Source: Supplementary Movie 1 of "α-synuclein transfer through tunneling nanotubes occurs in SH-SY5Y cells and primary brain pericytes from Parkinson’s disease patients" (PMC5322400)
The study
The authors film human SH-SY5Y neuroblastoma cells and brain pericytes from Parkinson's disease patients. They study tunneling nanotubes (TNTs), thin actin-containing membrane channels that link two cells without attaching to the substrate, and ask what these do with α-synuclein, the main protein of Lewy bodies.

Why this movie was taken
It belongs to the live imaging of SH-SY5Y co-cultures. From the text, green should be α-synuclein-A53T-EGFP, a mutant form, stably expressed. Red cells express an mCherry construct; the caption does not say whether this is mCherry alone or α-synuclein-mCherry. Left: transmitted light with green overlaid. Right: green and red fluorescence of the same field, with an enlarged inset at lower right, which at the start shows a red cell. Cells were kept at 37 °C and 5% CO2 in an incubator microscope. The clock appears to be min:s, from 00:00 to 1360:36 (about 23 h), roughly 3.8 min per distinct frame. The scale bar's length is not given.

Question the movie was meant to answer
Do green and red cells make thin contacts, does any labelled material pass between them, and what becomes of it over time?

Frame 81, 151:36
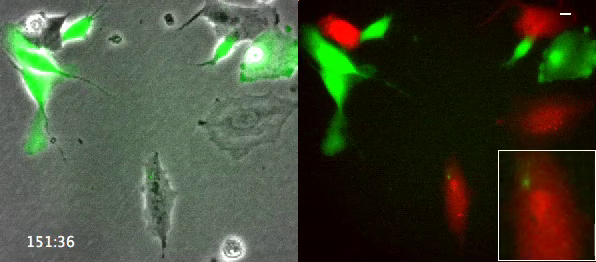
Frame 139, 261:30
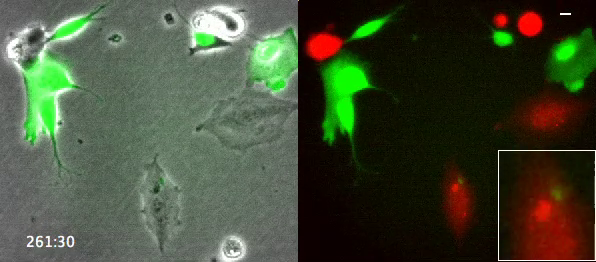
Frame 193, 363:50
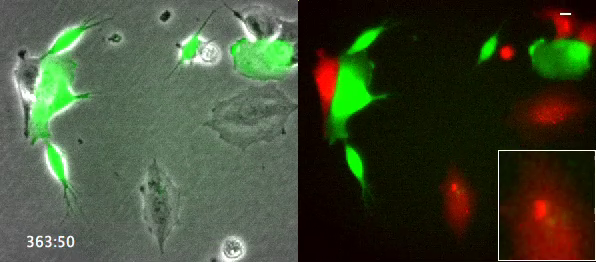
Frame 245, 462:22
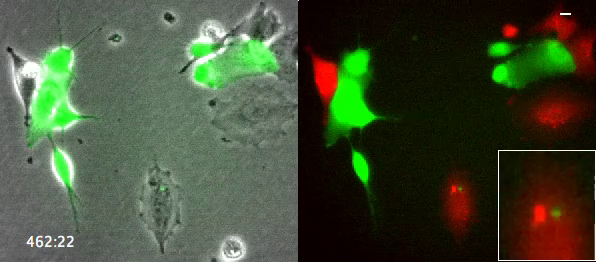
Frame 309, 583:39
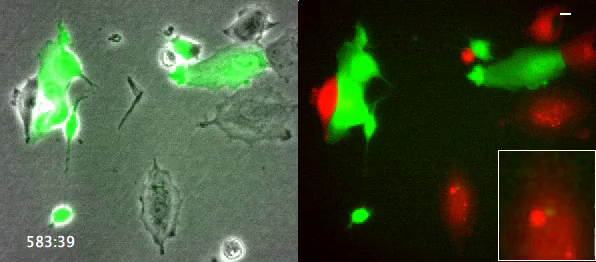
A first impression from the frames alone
A compact mCherry-rich body becomes visible next to the incoming α-synuclein-A53T-EGFP and outlasts it. Seen: no single mCherry body is evident at 75-113 min. A broad brighter region appears near 150-155, is compact by about 272 beside the EGFP deposit, and persists after the EGFP has gone. A flat mCherry cell without visible EGFP shows scattered puncta instead. Inference: the body may be a lysosomal cluster organised around the cargo. If the construct is α-synuclein-mCherry, it could also be host α-synuclein gathering near a mutant seed. Early cell thickness may simply hide a pre-existing body, and one recipient is not a pattern.

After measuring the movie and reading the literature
Recipient cell's red patch tightens beside green cargo
In one cell that received green α-synuclein, a compact red spot is real and outlasts the green, but it grows out of a looser red patch seen earlier in the same place, so it is probably the cell's own red-filled vesicles drawing together; whether the cargo helped cannot be told from one cell.

What cannot be tested comes first. There is one recipient, no organelle stain and no z-stack, so neither the cause nor the identity of the red body is shown.

What is seen: a red SH-SY5Y cell receives green A53T α-synuclein, and a compact mCherry body stands beside the deposit. Its half-height area falls from 103 to 33 pixels between frames 31-60 and 241-270, its contrast rises, and it persists to about frame 480, long after the EGFP reaches background near frame 340. The two sit side by side, not on top of each other.

The reported onset is too late. A broad bright patch is already there at frames 33-65. EGFP is in the cell by about frame 21, so the patch precedes close apposition but not cargo arrival. The rounded, saturated cell hides anything earlier. Red signal doubles within 3 pixels of the centre, rises slightly within 5, and falls within 7 and 9. This favours redistribution of existing material over net gain, though cytosol thinning contributes. Phase-dark granules mark the site early and late, less clearly in between.

Comparison cells cut both ways. Puncta concentrate without visible cargo in 2 of 4 measured non-recipients: the flat Movie 1 neighbour, while it shrinks, and one Movie 2 cell, while its contrast falls. The other two do not cluster lastingly. The recipient's contrast rise, 0.42 to 0.91, is matched in 0 of 4. Clustered mCherry vesicles therefore do not need visible cargo, but a tight, brightening body is so far seen only in the recipient.

The legend calls the recipient an 'mcherry expressing cell', and the paper lists mCherry control separately from α-synuclein-mCherry. Seeding of tagged host α-synuclein is thus very unlikely.

The likeliest explanation, at about 75%, is ordinary: mCherry persists in lysosomes (PMC3931630), mCherry alone forms autophagic puncta (PMC13399571), and these vesicles gather near the nucleus as the cell respreads. That final step is inference. Transferred α-synuclein in SH-SY5Y-derived cells is found partly in LAMP2-positive structures (PMC5193351), so cargo and host vesicles may simply share a neighbourhood. A cargo effect on clustering remains possible, at about 12-14%.

The source paper's supplement, the text read and all six figures do not report the red body. The practical lesson is modest: a red spot beside green cargo in an mCherry recipient needs LysoTracker and counts in matched non-recipients before it is read as a response.

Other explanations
1. Cargo helps organise or tighten the cluster (about 14%). For: close apposition while it tightens; 0 of 4 non-recipients matches the contrast rise; cargo entered before the patch was visible. Against: patch lay 10-14 px from cargo at frames 31-120; 2 of 4 cells without visible cargo also cluster; position correlation weak (y 0.02, x 0.56, frames 225-300).
2. Optical unmasking by flattening alone (about 8%; a contributor in any case). For: background drop. Against: area keeps falling after frame 81 while background is nearly flat, and the 3-px core signal doubles.
3. Host alpha-synuclein-mCherry gathering near a seed (under 2%). Against: the legend calls the recipient an 'mcherry expressing cell' and the paper lists mCherry control and alpha-syn-mCherry separately. Untagged host alpha-synuclein would not be visible.
4. Bleed-through, transferred red cargo, focus or compression (about 1% together). Against: spatially separate channels, long persistence, phase-dark counterpart for part of the time.

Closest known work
Nearest: PMC13399571 (opened, passages): mCherry-expressing HeLa and HepG2 have puncta co-localised with LC3B. Same: mCherry without a partner forms autophagic puncta. Differs: other cells, no alpha-synuclein, no cargo.
PMC3931630 (opened, passages): mRFP/mCherry fluorescence persists in lysosomes; cites Katayama 2008 'GFP-like proteins stably accumulate in lysosomes' (not opened). Differs: fusion-protein engineering.
PMC5193351 (opened, passages): alpha-synuclein transferred between SH-SY5Y-derived cells found mainly in LAMP2-positive structures among the compartments tested (6-9% of it). Differs: fixed images, GFP acceptors, no host red body.
PMC8291706 (not opened, abstract): alpha-syn fibrils redistribute lysosomes peripherally, opposite in direction.
Left as new: only the time course of one recipient's mCherry patch tightening beside cargo, cause untested.

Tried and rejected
My first draft called Movie 2 'decisive' and described one cell; measuring three Movie 2 cells and the Movie 1 neighbour with a threshold metric gave clustering in only 2 of 4, so the claim was narrowed. The earlier 25-brightest-pixel metric always selects 25 pixels and can exaggerate clustering when puncta fade. By the threshold metric even the recipient clusters only modestly (clumps 7.1 -> 5.1, rms 12.8 -> 9.4, largest fraction 0.63 -> 0.77), because a second punctum persists. The draft's 'nearly flat' integrated signal held only for the 5-px disc. Inset tracking before frame 61 jumps in the rounded cell. Following the body through division failed: saturation, then only small puncta in the daughters. Other Movie 1 red cells were too saturated, crowded or cut off to measure. Movie 2 red was estimated from an overlay, so contrasts across movies are only approximate; its lower-right cell was not used after division.

